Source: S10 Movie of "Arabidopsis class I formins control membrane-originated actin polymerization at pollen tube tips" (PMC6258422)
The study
The authors use Arabidopsis T-DNA insertion mutants and live imaging to ask what two class I formins, AtFH3 and AtFH5, do in pollen tubes. Formins are proteins that can nucleate and elongate actin filaments; class I plant formins carry a transmembrane domain.

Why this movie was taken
It is one of a set of four matching movies (wild type, fh3-1, fh5-2 and the double mutant). This one shows a single growing pollen tube of the fh3-1 fh5-2 double mutant, which carries insertions in both formin genes. Actin filaments are labelled with Lifeact-eGFP, expressed from the pollen promoter Lat52; brighter grey means more labelled actin. Single greyscale panel, no colour overlay. Z-series (0.7 µm steps) were collected every 2 s; the exact projection used for the movie is not stated. 180 frames, with a clock printed in the frame running from 0 to 358 s; playback 30 frames per second. No scale bar is visible in the frames shown.

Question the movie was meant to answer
How are actin filaments arranged in different parts of this pollen tube, and how do they change over time?

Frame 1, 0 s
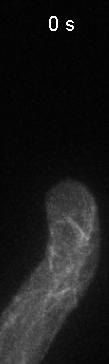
A pollen tube is a single cell that elongates only at its dome, where secretory vesicles deliver new membrane and wall. Actin organises that delivery. Long bundles in the shank carry myosin-driven organelle traffic, while in growing wild-type tubes filaments polymerise continuously from the plasma membrane of the apex and subapex [PMC7744591]. Membrane-anchored class I formins are the likely starters: AtFH3 sits along the whole tube membrane and AtFH5 at the apical membrane [PMC9232206]. This tube carries insertions in both genes, so the movie asks what array remains and how it turns over.

At 0 s, Lifeact reports mostly a dim, diffuse haze in the extreme apex, with few resolvable filaments; this could be unbound probe or filaments too fine and short to resolve. In the matching wild-type tube the dome is instead packed with bright filaments, so the missing cap is the first sign of what this mutant lacks. Just behind it, one conspicuous bundle crosses the subapex obliquely, and filaments follow the flank it meets. Farther back, another bundle lies across the bend, whereas the shank holds fainter, roughly lengthwise strands. Actin polymer therefore persists, but its order near the tip looks irregular. The bend shows that growth has changed direction, and any advance into the empty medium ahead will show whether the tube is still growing.

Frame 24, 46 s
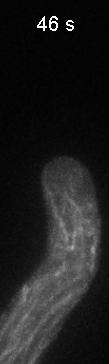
The tube is growing, and it rebuilds its subapical actin within seconds while it does so. The dome has advanced by nearly half a tube width in 46 s, fairly steadily, so secretion and wall expansion continue despite both insertions.

The oblique bundle is gone by 8 s. At 16 s a bright bundle instead follows the outer flank of the bend into the apex. By 24 s it has withdrawn to the subapex, and at 30 s thinner filaments line both flanks and reach the dome. Crosswise filaments then occupy the subapex, and by 46 s two strands meet there in a V. The extreme apex can therefore carry cortical filaments, but only briefly.

Probably severing, new assembly and myosin-driven sliding or buckling all contribute; strands leaving the imaged depth could mimic loss. Other nucleators, or residual formin activity, may supply this polymer. Shank strands also come and go within seconds, but they stay mostly lengthwise, so the shank differs from the tip-proximal array more in its order than in its stability.

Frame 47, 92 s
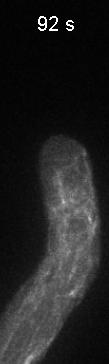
The tube keeps building new cell length while its tip-proximal actin is repeatedly remade. The dome advances about 0.4 tube widths, close to its earlier pace, and the actin-poor apex moves with it, so polymer must keep appearing in newly formed subapex.

No arrangement lasts. At 54 s a bundle follows the outer flank while another strand angles toward the apex, and by 62 s a faint band crosses from flank to flank. At 70 to 74 s strands line both flanks and reach the dome, the inner one brighter at first, so cortical entry is not limited to the outer side. At 76 s curved bundles enclose loops in the subapex and one reaches obliquely into the apex; these bundles gather into a dense clump by 80 s. By 84 s only short pieces remain, then by 92 s a lengthwise bundle and crosswise strands appear.

The curved bundles suggest buckling or myosin pulling, and the short pieces would fit severing, though neither is seen directly. Growth continues through these changes, so vesicle delivery probably does not depend on one fixed pattern. Shank strands also shift, but stay mainly lengthwise.

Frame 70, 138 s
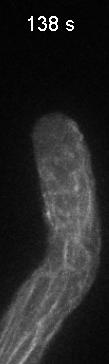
The tube keeps growing at about the same pace, adding roughly 0.45 tube widths, and the dome leans slightly further in the direction of the existing bend. Meanwhile its actin diverges: subapical structures still last only seconds, while the shank gains clearer lengthwise bundles.

At 100 s a bundle follows the outer flank into the apex, and a curved strand borders the actin-poor zone. By 108 s bundles loop close behind the dome. At 116 s a crosswise arch spans the subapex, but by 122 s mostly short pieces remain. An oblique strand follows at 130 s, then patchy cortical actin on the dome's outer shoulder at 138 s.

Filaments therefore repeatedly reach the apical cortex, more conspicuously on the outer flank. Whether this biases vesicle delivery and steers growth is a guess. The sharper shank bundles probably reflect lateral bundling or longer-lived polymer, although strands moving into the imaged depth could contribute. Even so, some strands still cross at the bend.

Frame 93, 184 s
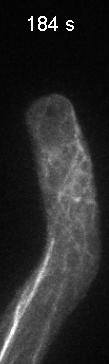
The shank reorganises: its several roughly parallel strands give way to one dominant bundle along the inner flank. At 146 s a strand kinks sharply at the inner bend while a thick bundle forms along the outer flank ahead of it. By 154 s the kinked strand has become an oblique bundle across the bend that lines up with the outer one, making a single S-shaped path. They separate by 160 to 164 s, and the outer bundle shrinks to a short piece against the outer wall by 168 s. The big switch comes between 160 and 168 s, and the inner bundle then brightens and ends near the bend at 184 s. Strands converge in a Y at 176 s, so filaments probably zipper together, perhaps through crosslinkers such as villins or fimbrins, while myosin pulls them sideways. Depth shifts could exaggerate the switch.

The subapex also keeps changing, from a fine mesh at 154 s to a curled bundle at 160 s and an outer-flank strand reaching the dome at 184 s. Growth continues, by nearly 0.4 tube widths, so it tolerates this shank rearrangement too. The dome's lean is greatest near 150 s and then begins to ease.

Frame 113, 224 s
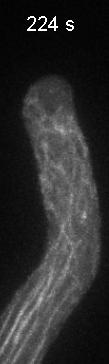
The shank reverses its earlier consolidation: the dominant inner-flank bundle gives way to a set of finer, lengthwise bundles. It is still bright at 190 s beside a faint parallel strand, dims from 198 s as others sharpen, and by 224 s about five share the shank and several converge at the bend. On the way, at 212 to 216 s, a kinked filament bows out to the outer wall of the bend, as myosin pulling or buckling could cause. The single bundle was therefore a transient state. Probably filaments peel apart as crosslinkers release and myosin pulls, with new polymer added; filaments moving into the imaged depth could contribute, and splitting is not directly resolved.

The subapex remains restless. Short, thick lengthwise pieces at 198 s are replaced by strands looping around a dark pocket near the apex at 204 s, possibly an organelle or vesicle-rich region. Thin strands reach the very front of the dome at 208 s. By 224 s a crosswise band borders the actin-poor apex, with patchy filaments on its inner shoulder.

Growth stays steady at nearly 0.4 tube widths, so tip extension tolerates both shank states. The dome's lean continues to ease and its axis is almost straight by about 220 s.

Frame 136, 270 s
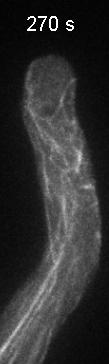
The shank bundles consolidate again, while the subapex assembles and loses a thick crosswise array within seconds. The several strands of 224 s become fewer, and by 254 s one dominant bundle runs toward the bend. At 262 s a neighbouring strand meets it in a Y, and at 270 s it continues past the bend into strands that fan forward. The shank thus shifts between bundled and dispersed states, probably as crosslinking and myosin pulling trade off.

Near the tip, filaments reach both shoulders at 240 s and form a collar around the actin-poor apex by 248 s. Thick crosswise bundles appear behind it by 250 to 254 s, give way to a fine mesh by 262 s, and by 270 s oblique strands cross the subapex. Severing with renewed assembly could explain this, as could movement in depth.

The dome advances another 0.4 tube widths or so. Its axis, already straightened, now points only a few degrees toward the outer flank. Whether the actin changes steer this small turn remains a guess.

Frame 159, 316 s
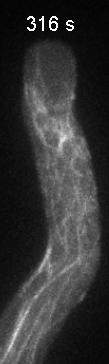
The shank completes a second round of bundling and loosening. The dominant bundle thickens and brightens from 286 to 300 s, a second strong strand runs beside it by 308 s, and by 316 s both are dimmer among finer lengthwise strands. At the bend, one strand now hugs the inner flank while another arcs toward the outer side. Two rounds suggest recurring switching, probably as crosslinking and myosin pulling trade off, though two are too few to show a regular rhythm and strands may also shift in depth.

Near the tip, an oblique strand at 278 s yields to lengthwise ones, then a crosswise band by 292 s. At 308 s filaments loop well into the apex, one of the deepest entries so far, yet by 316 s only a faint strand remains there, with dense actin behind it. Perhaps filaments were severed or pulled back. The actin-poor apex is thus repeatedly invaded and cleared.

The dome advances about 0.3 tube widths, slightly less than before, so growth persists through both changes.

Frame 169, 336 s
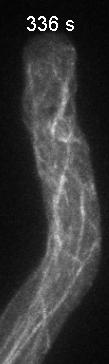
The forward half of the tube assembles long bundles within about 10 s, linking the tip-proximal array to the bend. At 316 s this region holds hazy, fine strands; by 336 s bright lengthwise bundles run through it, one extending almost from the subapex to the inner side of the bend. Filaments probably zipper together with added polymer, though strands entering the imaged depth could contribute.

At the tip, actin switches flanks. A thick inner-flank bundle reaches far into the apex at 320 s, shrinks by 322 s and gives way to mesh by 326 s. Loops form in the subapex at 330 s, and a bundle from the outer shoulder joins one by 332 s; a smaller ring remains at 336 s. Buckling under myosin pulling, or filaments wrapping an organelle, could explain it.

Behind the bend, one bundle dominates again from about 322 to 332 s, now along the middle of the shank rather than its inner flank, then dims, a third bundling round. The dome advances about 0.15 tube widths in 20 s, so the preceding slowdown has ended and deep apical entries coincide with normal growth.

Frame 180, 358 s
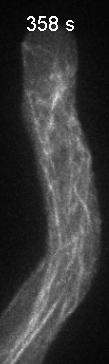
The tube again sends actin into the apex and withdraws it within about 10 s, this time along the outer flank. The subapical ring is gone by 340 s, so it was a passing loop. By 344 s a mesh borders a nearly actin-free apex. Strands reach the dome's outer shoulder at 348 to 350 s and gather into an oblique bundle by 354 s. By 358 s the bright part lies back in the subapex, and only a faint strand remains near the inner shoulder. Zippering, then severing or rearward pulling by myosin, could explain this.

The forward half's long bundles fade into haze behind the subapex by 344 to 350 s, though strands near the bend persist and cross to its outer wall; a strand along the inner flank then links subapex to bend again. Behind the bend, one prominent bundle becomes several. The dome advances about 0.15 tube widths in 22 s, so growth holds its pace.

Across the movie, this double mutant keeps growing and assembling actin, so other nucleators or residual formin activity probably contribute. What it never builds is the dense apical filament cap that the matching wild-type tube keeps throughout and each single-mutant tube retains at least in part. That fits overlapping roles for AtFH3 and AtFH5 in starting filaments at the apical membrane, though one tube per genotype cannot prove it.

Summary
A pollen tube extends only at its dome, where secretion adds membrane and wall. Long actin bundles in the shank generally carry organelles there by myosin, while filaments polymerised from the apical membrane help direct vesicles. This fh3-1 fh5-2 tube grew about three tube widths in 358 s. It leaned increasingly to one side until about 150 s, then straightened by about 220 s. Advance was about 0.4 tube widths per 46 s, slowed by about a quarter between 270 and 316 s, and then recovered.

The apex stayed actin-poor throughout, although filaments repeatedly entered it and disappeared. Subapical actin was remade within seconds: an oblique bundle at 0 s, lengthwise and crosswise strands at 92 s, a crosswise band at 224 s, dense patches at 316 s and an oblique bundle at 358 s. The shank alternated between one dominant bundle (184, 254 and 300 s, briefly again near 330 s) and several strands (224, 316 s). Assembly, severing, zippering and myosin pulling probably combine, but none was resolved directly. Actin polymer and growth therefore persist in this mutant, but without an apical filament cap.

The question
Three zones are clear: an actin-poor apex, a restless subapex with oblique, crosswise or looped strands, and a shank with mainly lengthwise but also mobile bundles. The first half tube width of the dome is about two thirds as bright as the subapex, against about equal in the wild-type tube and 0.9 to 1.0 in the single mutants. Subapical filaments are less aligned with the tube: about 73% of the filament signal lies within 30 degrees of the axis, against about 90% or more in the other three tubes. Most of the subapical pattern is replaced or displaced within 2 to 4 s; dominant shank bundles last tens of seconds. Cortical filaments reach the apex transiently, on either flank (16, 72, 138, 308, 320 and 348 to 358 s).

Because each single mutant keeps apical filaments, AtFH3 and AtFH5 probably overlap in starting them at the membrane; a review reports that they are redundantly required for this [PMC7744591]. The movie does not show where filaments nucleate, their polarity, or whether they sever, slide or leave the imaged depth. It is one tube per genotype, and this one is bent, which may lower the alignment value.

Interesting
1. Actin here rearranges far faster than in the matching tubes: the subapical pattern correlates only about 0.25 with itself 2 s later, against 0.7 to 0.85 in wild type and single mutants, and the shank is also less persistent (0.35 against 0.6 to 0.65). Filaments not anchored at the apical membrane might be swept about by myosin and streaming, or turn over faster. The contrast is clear for these tubes; the cause is a guess. Tracking filaments and organelles together, with and without myosin inhibition, in many tubes would separate movement from turnover.

2. Shank bundles behind the bend are faint in the first two minutes apart from brief strands, then consolidate and disperse repeatedly. Bundling may mature with distance from the tip, with crosslinking and myosin pulling competing. I am moderately sure of the switching, but not of any rhythm, and depth may shift. Full z-stacks of many tubes, and villin or fimbrin mutants, would help.

3. Growth slows between 270 and 316 s and recovers while filaments still make deep apical entries (320 to 336 and 348 to 354 s), so intruding actin does not obviously block secretion. In the matching vesicle movies, RabA4b marker fills a longer, less sharply bounded zone, with a dark pocket, in the double mutant than in the wild type. Imaging RabA4b and Lifeact together would show whether the missing apical cap loosens vesicle confinement. Confidence is low.

